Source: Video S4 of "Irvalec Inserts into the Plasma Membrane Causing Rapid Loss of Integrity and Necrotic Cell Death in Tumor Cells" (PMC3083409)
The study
The authors treat cultured human tumour cell lines with Irvalec (elisidepsin, PM02734), a synthetic cyclodepsipeptide related to the marine compound Kahalalide F, and study how it acts on the cells, using viability assays, dyes, calcium imaging, electrical recordings and fluorescent forms of the drug.

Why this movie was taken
It is one of several tests of the state of the plasma membrane during drug exposure. A549 human lung cancer cells were loaded with calcein-AM (1 µM for 15 min in the methods), washed, and treated with 10 µM Irvalec. Calcein-AM enters cells and becomes fluorescent calcein (green), which stays in the cell interior as long as the plasma membrane is intact. Single panel, fluorescence microscopy, one field of living cells. The printed clock runs from 0 to 300 s over 61 frames, so about 5 s apart. The exact moment of drug addition relative to the clock is not stated. No scale bar is visible in the first and last frames. No untreated cells are shown alongside.

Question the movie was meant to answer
Does the calcein signal in the cells change during exposure to Irvalec, and if so how, when and in which cells?

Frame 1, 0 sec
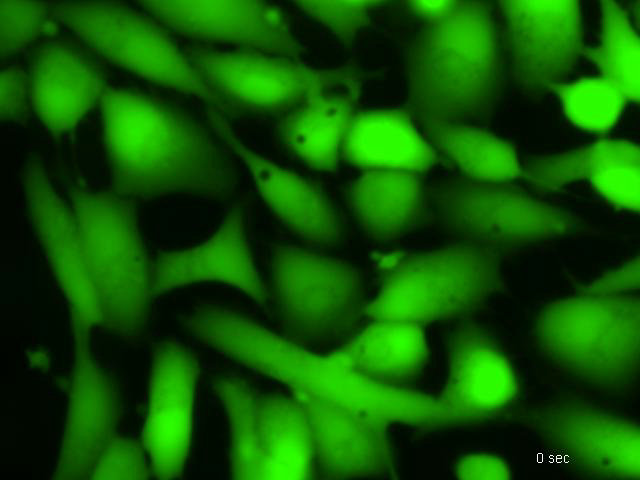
These A549 lung carcinoma cells are holding calcein behind apparently intact plasma membranes. Calcein-AM is uncharged enough to cross the lipid bilayer; esterases inside the cell then cleave it into calcein, a small (about 620 Da), strongly charged dye that an intact membrane retains well. The dye therefore reports barrier function: a breach large enough to pass it would let it diffuse out and be diluted in the medium. Smaller, ion-selective leaks could go unnoticed.

At clock 0, every cell that can be made out is filled, out into its thin processes, while the gaps between cells stay dark. Calcein spreads through the cytosol and, in several cells, over a slightly brighter oval that is probably the nucleus, which small dyes enter through nuclear pores. Small round dark spots are probably vacuoles that exclude it. Most cells are spread, spindle-shaped or polygonal and attached; a few are rounded and much brighter, probably because they are thicker, though uneven loading or esterase activity could contribute. The brightest look saturated, so early dye loss there could be hidden.

I see no blebbing or obvious leakage, but one frame cannot show whether loss has begun, and Irvalec may already be present. Later dimming must also be weighed against photobleaching, since no untreated cells are shown.

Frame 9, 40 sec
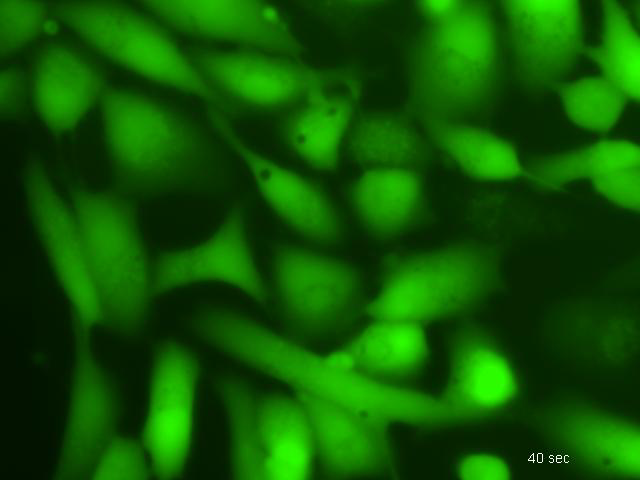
Plasma membranes are failing one cell at a time, and the breaches are large enough to pass calcein. Small calcein-filled fragments between cells fade first, by 15–20 s, perhaps because so little volume empties quickly. The brightest central cell and the spindle-shaped cell near it fade from about 20 s; the spindle is nearly empty by 30 s, and the bright cell has lost most of its dye by 35 s. The large cell at the right still looks almost full at 25 s but has lost nearly everything by 40 s, while the rounded cell above it and the broad upper-left cell are now dimming. Once begun, loss takes only about 10–20 s, leaving faint granular signal, probably dye in organelles.

Photobleaching cannot explain this: touching neighbours under the same light stay filled, and the medium brightens as cells empty, as expected if dye is escaping. The staggered onset suggests each membrane reaches its own threshold, though local drug arrival could contribute. A threshold fits other work, in which elisidepsin permeabilizes cells with a Hill coefficient of about 3.3 and is proposed to need a critical membrane concentration (PMC3877891). The rounded bulge beside the long central cell was already there at 0 s, so it is not evidence of new blebbing. Calcein loss alone cannot distinguish discrete pores from broader membrane disruption.

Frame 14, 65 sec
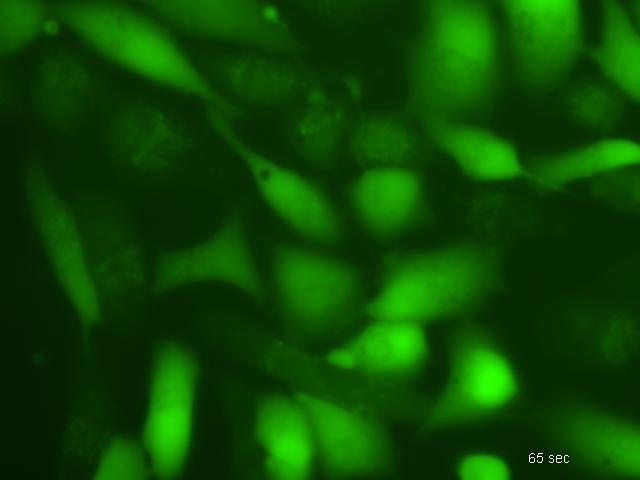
Membrane failure is spreading to many more A549 cells, still as independent events. The broad cell at upper left, already about half empty at 40 s, finishes most of its loss by 50 s, while the vacuolated cell, its upper neighbour and the long central cell empty mainly between 45 and 60 s. Each takes roughly 10–25 s from clear onset to near-empty, so loss remains fast once it starts. The left spindle and the tripolar cell are about half empty by 65 s, and the spindle's touching neighbour has already emptied, yet several cells beside emptied ones remain full.

Emptied cells keep a fine granular or thread-like signal, probably dye held in mitochondria or ER, which would mean that internal membranes outlast the plasma membrane; autofluorescence is an alternative. These granules stay in place, but calcein marks only dye-filled space, so swelling or empty membrane blebs at the edge of an emptied cell would go unseen.

The bulge remains filled after the long cell empties, so it probably belongs to the bright rounded neighbour. Two small bodies near the upper edge of the field also stay bright, so small volume alone does not dictate early loss.

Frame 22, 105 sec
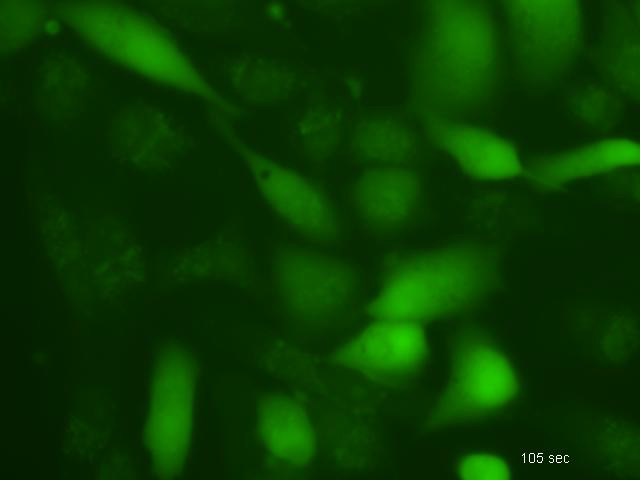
More A549 membranes have become leaky to calcein, now at clearly different rates. The left spindle, the tripolar cell and cells at the lower-left and lower-right edges empty mainly by 80–85 s, and the broad cell in the bottom pair goes from mostly full at 85 s to nearly empty at 100 s. The polygonal central cell, both large upper-right cells and the elongated cell near the lower edge instead lose about 40–45% of their signal over the 40 s, and the rounded cell above the polygonal one is losing dye from about 90 s. Slow loss probably means less leak area for its volume, so the 10–20 s I gave is not general. The upper-left spindle, linked right-hand spindles and touching pair all dim by a similar 15–20%. A decline shared by such different cells is probably bleaching, and it is too small to explain the other losses.

The tripolar cell's granules appear as its diffuse dye drains, so they were probably masked before.

The bulge vanishes by 80 s, leaving a tapered, filled process: either a bleb retracted, or a separate overlying fragment emptied. My assignment of it to the rounded neighbour is therefore uncertain.

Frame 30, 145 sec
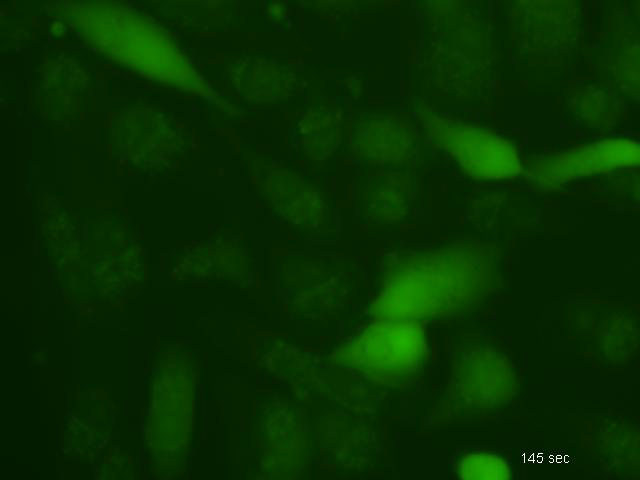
Another group of A549 cells loses its permeability barrier, mostly between 105 and 120 s, leaving few filled cells. Both large upper-right cells, the mid-field spindle with a dark vacuole and the lower of the stacked rounded cells empty in this period. The polygonal cell finishes its loss more quickly than it began, exposing thread-like residue. The tapered cell beside the touching pair stays well filled until about 110 s, then drains into 145 s.

Its body and tail dim together, with no gradient spreading from one point. Calcein probably mixes through the cytosol faster than it escapes, so the membrane limits the loss and this signal cannot locate the breach. The elongated cell near the lower edge, already fading, drops further until about 130 s and then levels off at a diffuse remainder no brighter than the residue of the emptied bright central cell, so resealing need not be invoked.

The upper-left spindle, linked right-hand spindles, touching pair and rounded bottom-edge cell remain filled. All dim by a similar 13–20%, again like a shared cause such as bleaching, though small leaks are possible. Their resistance may reflect membrane composition, repair capacity or drug binding, none of which calcein reveals; in other tumour cells, loss of glycosylceramides prevents elisidepsin accumulating in the membrane (PMC4608773).

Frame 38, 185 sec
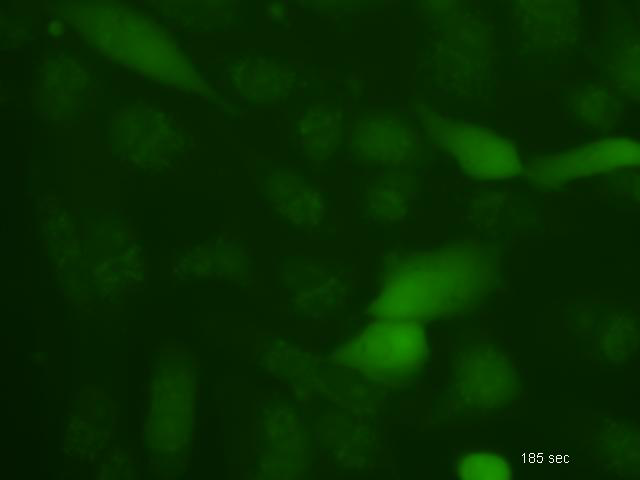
Rapid calcein loss has nearly stopped, and the main change is a slow leak in the upper-left spindle cell. Its dimming steepens from about 150 s and it has lost almost half its remaining signal by 185 s, with body and tapering tail fading together and its outline unchanged. The touching pair loses only about 20% over the same 40 s and the rounded bottom-edge cell about 16%, so bleaching alone cannot explain the spindle's loss, and I now favour a leak for this cell. Its breach probably offers little leak area for the cell's volume, either because few lesions have formed or because repair partly offsets them. The linked spindles are intermediate, losing almost 30% with a slight steepening, so they too may be starting to leak.

The tapered cell and the elongated lower cell lose a little more of their diffuse signal, which could be slow residual efflux or bleaching. Granular residue in the emptied cells hardly changes, consistent with a bound or organelle-enclosed pool.

The few filled cells still keep calcein, but smaller ion leaks are not excluded.

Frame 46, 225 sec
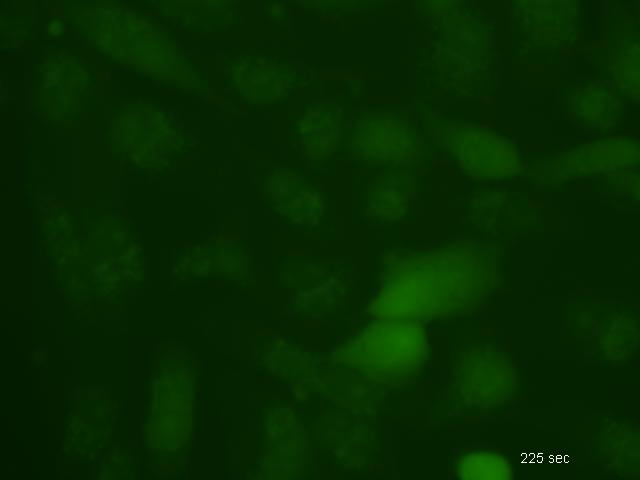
The linked right-hand spindles have now clearly become leaky too, so their earlier retention was a delay, not lasting resistance. Their fading steepens from about 180 s, each loses about half its signal after 185 s, and by 225 s each keeps only a weak diffuse signal in an unchanged outline. This takes more than 30 s, far slower than the early collapses, so their membranes probably carry little leak area for their volume. Their parallel decline could mean a shared cytoplasm, as in daughter cells still joined, or simply similar membranes; calcein cannot show which.

The upper-left spindle drains almost to the level of emptied cells by about 220 s, with its loss slowing as its gradient runs down.

The touching pair and the rounded bottom-edge cell all dim by a similar 25–30%, which could be a small leak or bleaching; the rounded cell remains brightest. These three are the only clearly filled cells left. In the cells that emptied early, what still shows is mainly a compact residue around the cell centre; their thin processes have faded from view, so this dye cannot say whether their membranes keep their shape.

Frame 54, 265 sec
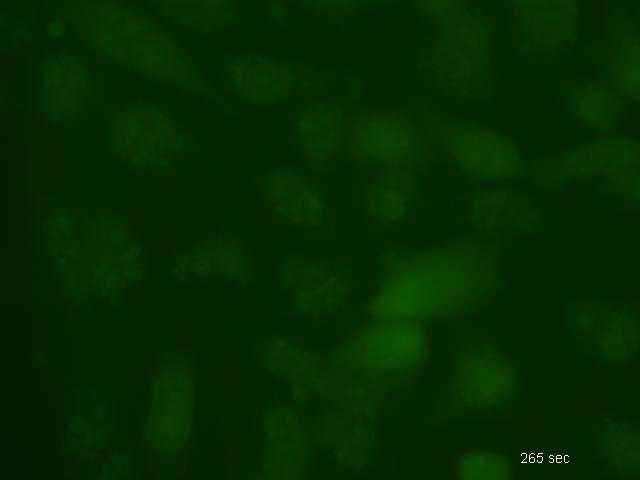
The rounded bottom-edge cell is now losing calcein quickly enough to count as leaky, so it too was probably delayed rather than resistant. Its dimming steepens from about 230 s and it loses more than half its signal in these 40 s, falling from clearly brightest to moderate, without an abrupt collapse. That fits a small leak area for cell volume or repair that partly keeps pace. The touching pair dims more slowly, both cells losing about a third, and the lower cell's tapered process nearly merges with the background.

I had left bleaching open for these cells. The change of slope favours a leak in the rounded cell, but the pair's steadier decline speeds up only a little, so a small leak and bleaching remain hard to separate there. The stable residue in emptied cells is only a partial control, because bound dye or autofluorescence may bleach differently.

The linked spindles finish most of their loss by about 245 s, then level off with a faintly mottled residue. They and the other slowly emptied cells still show their outlines, but early-emptied cells show only central residue, so breakup or blebbing of those membranes cannot be judged; viability is not measured here.

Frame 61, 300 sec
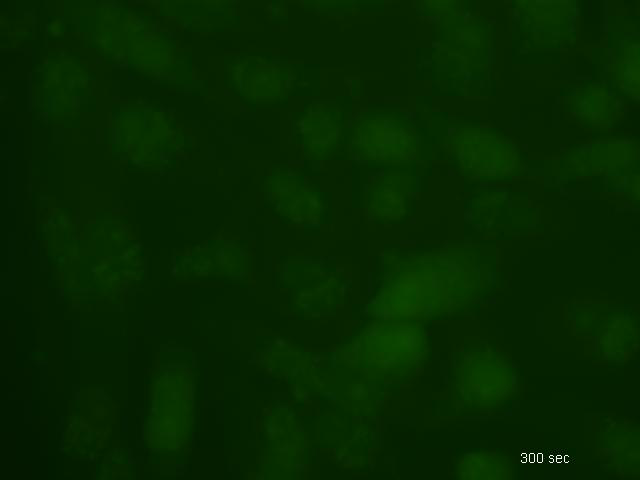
The last A549 cells to hold calcein keep dimming slowly, and by 300 s none is strongly filled. The touching pair dims evenly and without any abrupt step, staying only modestly above its emptied neighbours, while the rounded bottom-edge cell falls close to their level. Gradual loss fits a small leak area draining a shrinking gradient. Because residue, background and the already emptied linked spindles weaken a little too, bleaching, a small fall in illumination or dye dispersing into the medium may contribute to this late decline.

Over the recording, essentially every cell that could be followed lost most of its calcein, with onsets and rates varying from seconds to minutes; for the touching pair, bleaching could account for much of the loss. This supports a plasma-membrane breach that passes small solutes, probably caused by Irvalec, though no untreated cells are shown. Faint mottled residue persists where the cells were, but an emptied cell's edge is no longer marked, so intact shape cannot be claimed. Elisidepsin is known from other work to raise giant vesicles on sensitive tumour cells within 5 min (PMC4608773); such empty vesicles would be invisible here. Calcein reveals neither the lesion's structure nor cell death.

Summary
A549 cells convert calcein-AM into charged calcein, which an intact plasma membrane retains, so loss of the diffuse signal reports a breach that passes small solutes. At 0 s every discernible cell was filled. Small fragments faded by 15–20 s and the first whole cells from about 20 s. By 65 s many cells had emptied beside filled neighbours while the medium had brightened, as expected if dye was escaping. Another group emptied mainly between 105 and 120 s, leaving six clearly filled cells at 145 s. These had been dimming together by roughly 15–20% per 40 s, probably through bleaching; then, one after another, most of them departed from that shared decline. The upper-left spindle drained from about 150 to 220 s, the linked spindles from about 180 to 245 s, and the rounded bottom-edge cell from about 230 s. The touching pair dimmed slowly to the end, when no cell was strongly filled. Where both could be followed, body and processes dimmed together, probably because calcein mixes faster than it escapes. A faint residue persisted, but the edges of early-emptied cells were no longer marked, so calcein cannot show whether their membranes swelled or blebbed.

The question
Yes: calcein fell in essentially every cell that could be followed, asynchronously, from about 15–20 s to the end. Early losses were often abrupt (about 10–25 s); several late ones took tens of seconds. The frames at 0, 65, 145, 225 and 300 s show this sequence. The movie answers clearly whether, when and where the signal changed. Filled cells beside emptied ones at 65 and 145 s exclude bleaching as the main cause, though it may explain much of the slow decline shared by filled cells and cannot be separated from a small leak in the touching pair. Attribution to Irvalec is only partly answered, because no untreated cells are shown and the time of addition is unknown. Lesion structure, membrane shape after emptying and cell death are not addressed.

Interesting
First, cells that failed late leaked more slowly. Across nearly 30 cells, loss took about 10–25 s before 60 s, mostly 20–45 s around 100 s, and longer after 150 s, even when a slow shared dimming is allowed for. This could mean fewer lesions, active repair, or falling free drug. Other work proposes that elisidepsin must reach a critical level in the membrane (PMC3877891), which would also stagger onset. The pattern is clear, its cause is not. Single-cell traces could be combined with fluorescent drug, volume measurements, varied doses, and calcium removal to impair repair, with the caveat that calcium may also affect injury.

Second, emptied cells kept granular or thread-like signal that outlasted the diffuse dye. It may be calcein in mitochondria or ER, implying internal membranes that still retain it, or bound dye or autofluorescence. I am confident it persists, but not of its identity. Organelle markers, unloaded cells and selective permeabilization of internal membranes would help.

Third, the two linked spindles faded nearly in parallel, steepening from about 180 s. They may share cytoplasm, perhaps as unseparated daughters, or merely have similar membranes. One pair is weak evidence. Photobleaching one partner before treatment would test dye exchange, and tracking divisions would test whether sister cells fail together.

